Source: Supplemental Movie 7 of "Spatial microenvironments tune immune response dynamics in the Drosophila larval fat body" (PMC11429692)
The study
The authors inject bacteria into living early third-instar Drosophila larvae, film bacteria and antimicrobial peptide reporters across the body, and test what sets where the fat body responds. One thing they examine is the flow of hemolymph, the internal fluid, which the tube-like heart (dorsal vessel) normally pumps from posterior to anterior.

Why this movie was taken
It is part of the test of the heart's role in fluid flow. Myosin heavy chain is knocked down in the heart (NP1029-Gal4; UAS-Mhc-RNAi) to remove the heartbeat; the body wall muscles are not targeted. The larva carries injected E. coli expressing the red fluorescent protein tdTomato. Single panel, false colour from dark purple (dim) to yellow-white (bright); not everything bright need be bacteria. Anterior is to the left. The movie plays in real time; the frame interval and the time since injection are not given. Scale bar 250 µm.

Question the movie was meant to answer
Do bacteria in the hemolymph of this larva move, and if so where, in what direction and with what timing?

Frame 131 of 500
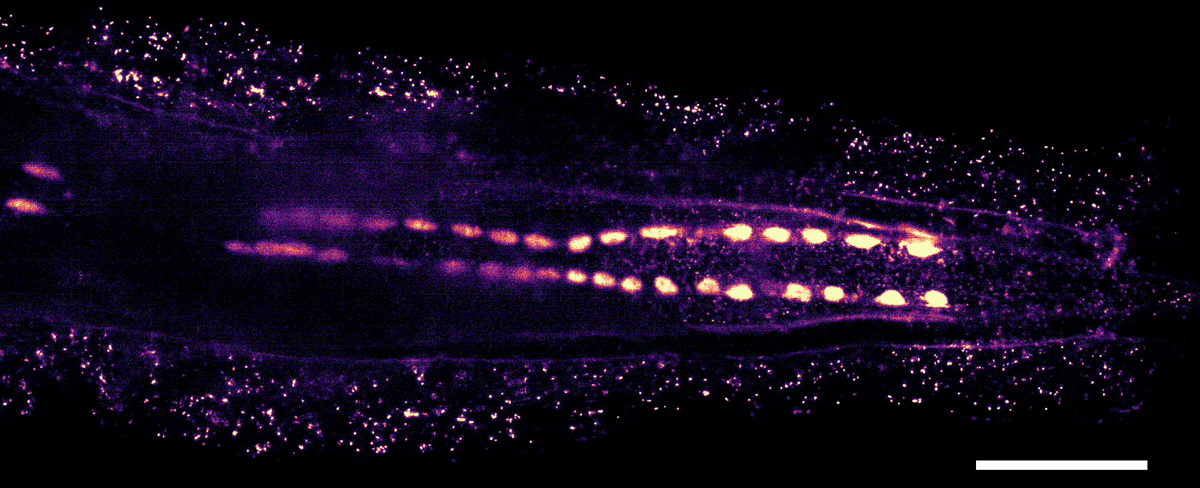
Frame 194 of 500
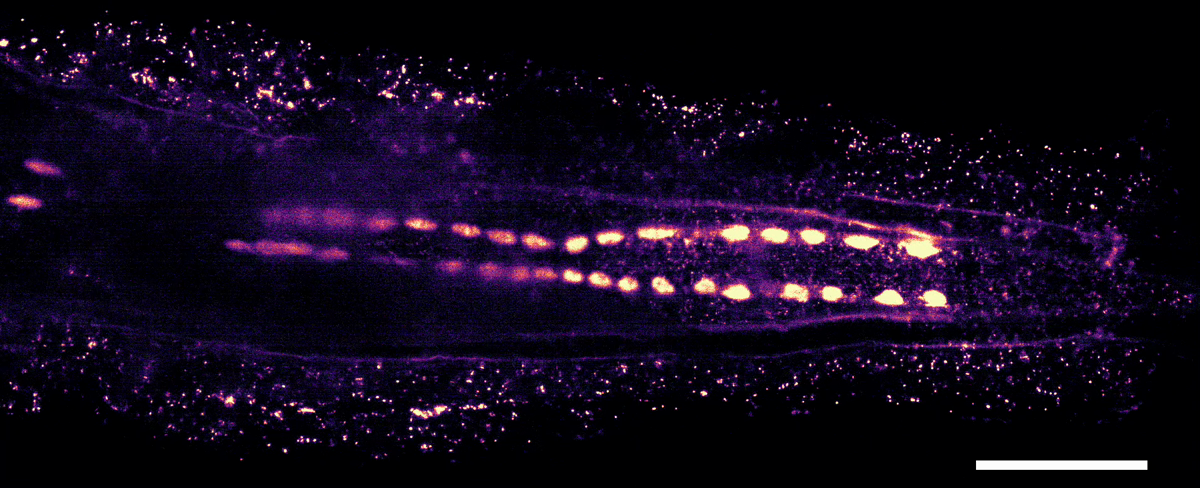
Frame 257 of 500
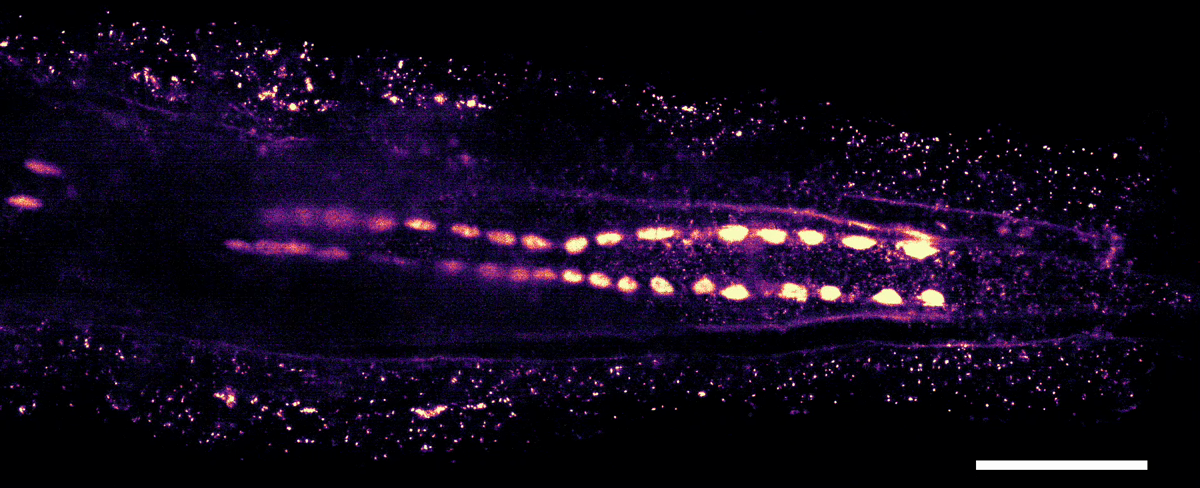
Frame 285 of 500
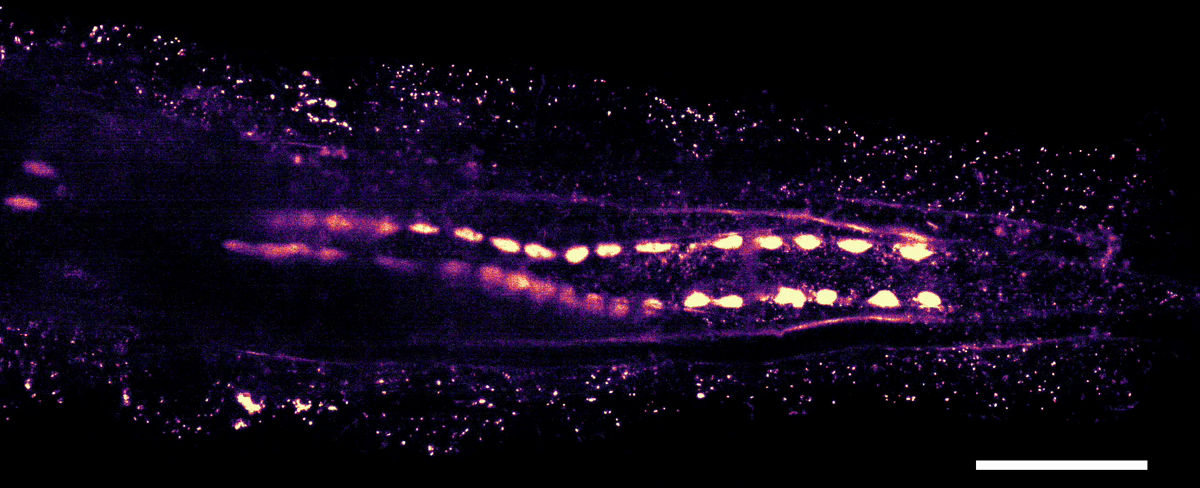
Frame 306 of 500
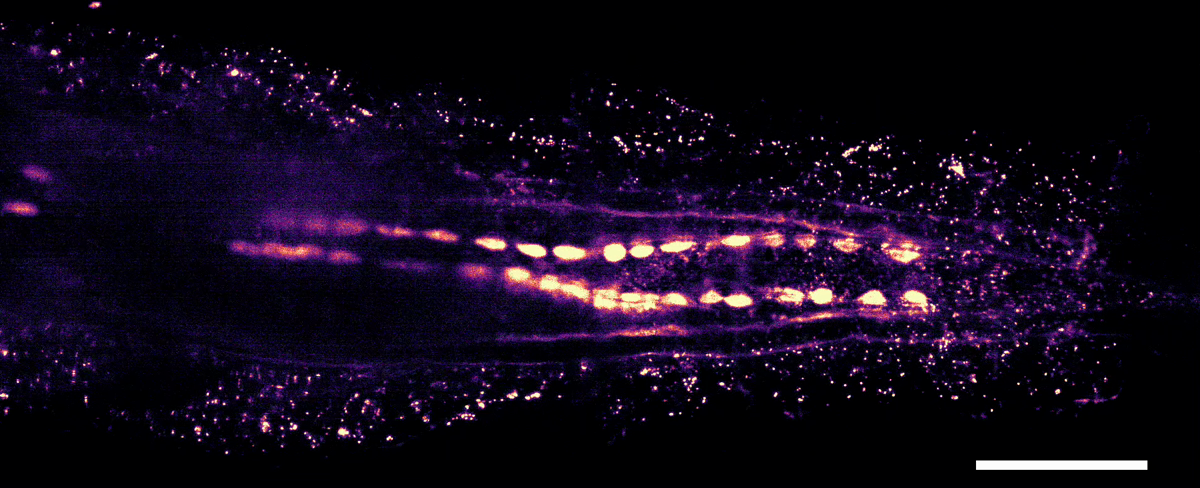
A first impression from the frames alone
A regular lengthwise rhythm persists in the heart region despite heart myosin knockdown, in opposite phase at the two ends of the chamber. Seen: at rest, nephrocytes slide 1 to 2 µm about every 5 to 6 frames. Front and rear cells move oppositely, the outer rim stays fixed and the rows do not pulse sideways. The opposite phase argues against stage vibration, whole-body twitching or image jitter, because the tissue between the two ends must shorten and lengthen. Inference: leftover myosin may let part of the heart shorten along its length without closing the lumen, or alary or gut muscle pulls on it. If the heart is responsible, the knockdown removes pumping but not all contraction, so the genotype is 'no pump' rather than 'no beat'.

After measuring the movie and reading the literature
One "no-heartbeat" fly larva still shows heart-region rhythm
In one fly larva whose heartbeat was said to be removed by depleting heart myosin, cells along the heart still rock lengthwise about every six frames, with almost no sideways pulse; the source of the motion, and its rate in seconds, are untested.

First, what is missing. The cause of this motion was not tested: the heart wall is unlabelled, the frame interval is not given, and only two knockdown larvae are available. The rhythm is seen in one of the two; in the other, Movie 4, no heart-rate peak appears, in a moving larva whose heart is not resolved.

What is seen is firm. In the larva of this movie, described as lacking a heartbeat, the pericardial nephrocytes slide back and forth at rest every 5.75 frames. Separate tracking finds this period in 21 of 22 bright cells; the exception sits where motion is almost nil. All four cells at the rear move opposite to those at the front, with correlation -0.86 between ends. Travel is about 1.9 µm in front and 1.0 µm behind. Both ends keep the rhythm in six of six windows in the long rest and two of two early in the second; the last window is unclear.

Two details differ from the first reading. The rear body wall moves at the same period in frames 131-257, so the rim is not fixed everywhere. Yet in the second rest that wall is nearly still while chamber contents move about 1 px. The rows also pulse sideways, by only about 0.2 µm.

The bacteria movie of a beating heart, at the same scale, moves every 6.5 frames at a stamped 0.03 s per frame, with lengthwise motion of the same order and a width change of about 0.9 px against 0.10-0.16 px here. An Ork1-silenced heart shows no such rhythm.

I favour residual cardiac contraction, about 60%. Several results do not support it. At 0.03 s per frame the rate would be 5.8 Hz, above the two autofluorescence hearts at 3.6 and 3.9 Hz. The beating heart moves in one phase along the part in view, so the opposite-phase pattern has no control match. The middle of the chamber stretches in the brief phase, so what shortens is unknown. Alary muscle, tail wall and gut remain possible.

The passages read and Figure 4 treat the heartbeat as gone; drawn pages of S6-S9 were not opened. The nearest paper opened shows that loss of the myosin chaperone unc-45 leaves larval hearts slightly faster, dilated and weaker. What is left as new is a lengthwise rhythm in one larva called heartbeat-free. The paper's conclusion about pumping does not depend on it.

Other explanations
1. Alary or other attached muscle pulling the vessel: ~15%. For: attached to the heart; NP1029 activity there not checked. Against: a review reports no consistent link between alary contraction and beat rate, and very elastic behaviour (PMC10822924). Not tested.
2. Body-wall or tail twitching: ~10%. For: rear wall moves at the same period in 131-257. Against: in 373-428 the wall is nearly still while chamber contents move ~1 px; mid-body wall lacks the peak.
3. Gut or hindgut contraction under the heart: ~10%. For: gut not visible, so a match cannot be excluded. Against: motion follows the nephrocyte rows; gut peristalsis is much slower (established knowledge), if the interval is 0.03-0.09 s.
4. Stage, illumination or codec artefact: ~1%. Against: opposite phases, local node, still mid-body cuticle, drifting period.
5. Failed knockdown or another cause: ~4%. Against: row-width pulse several-fold below Movie 5. A merely weak knockdown is a form of the main explanation.

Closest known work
Nearest opened: PMC3143160 (keyword passages): cardiac unc-45 (myosin chaperone) knockdown; third-instar hearts show small tachycardia, mild dilation and depressed fractional shortening; adult defects are mimicked by myosin knockdown. Same: weakened contraction with rhythm kept after myosin loss. Left as new: in 1 larva described as having no heartbeat, a lengthwise rhythm with very small width change.
PMC10822924 (keyword passages): alary muscles elastic, no consistent link to beat rate; no myosin knockdown.
PMC11925464 (search listing only): valve cells; not opened.
PMC11429692 (source, opened): heartbeat reported as eliminated.
Six searches found no report of this residual motion. The paper's references 45 and 46, the source of the method, were not opened, so prior mention there is possible.

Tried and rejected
Repeated or codec frames: none. Stage jitter: rejected. Wall twitch as sole cause: disfavoured by the second rest, where the wall is nearly still.
Negative test: Mhc-RNAi half of Movie 4 has no clear heart-rate peak in 4 of 4 patches (lengthwise peaks at 2.2-2.4 Hz, ratios 4-13). An added 0.4 px (~0.9 µm) wobble was recovered in 4 of 4 (ratios 52-127). Patches follow trachea, gut and wall in a moving larva, so the heart itself is not excluded. Small sideways peaks at 3.5-3.8 Hz (ratios 4-8, ~0.1 px) are too weak to read and also occur in the body-wall patch.
Ork1 half of Movie 8: no beat-like peak in 3 of 3 patches (<=0.1 px), added wobble recovered in 3 of 3.
First version of that test failed with a code error. A sixth movie was refused. Naming the shortening segment: left open.

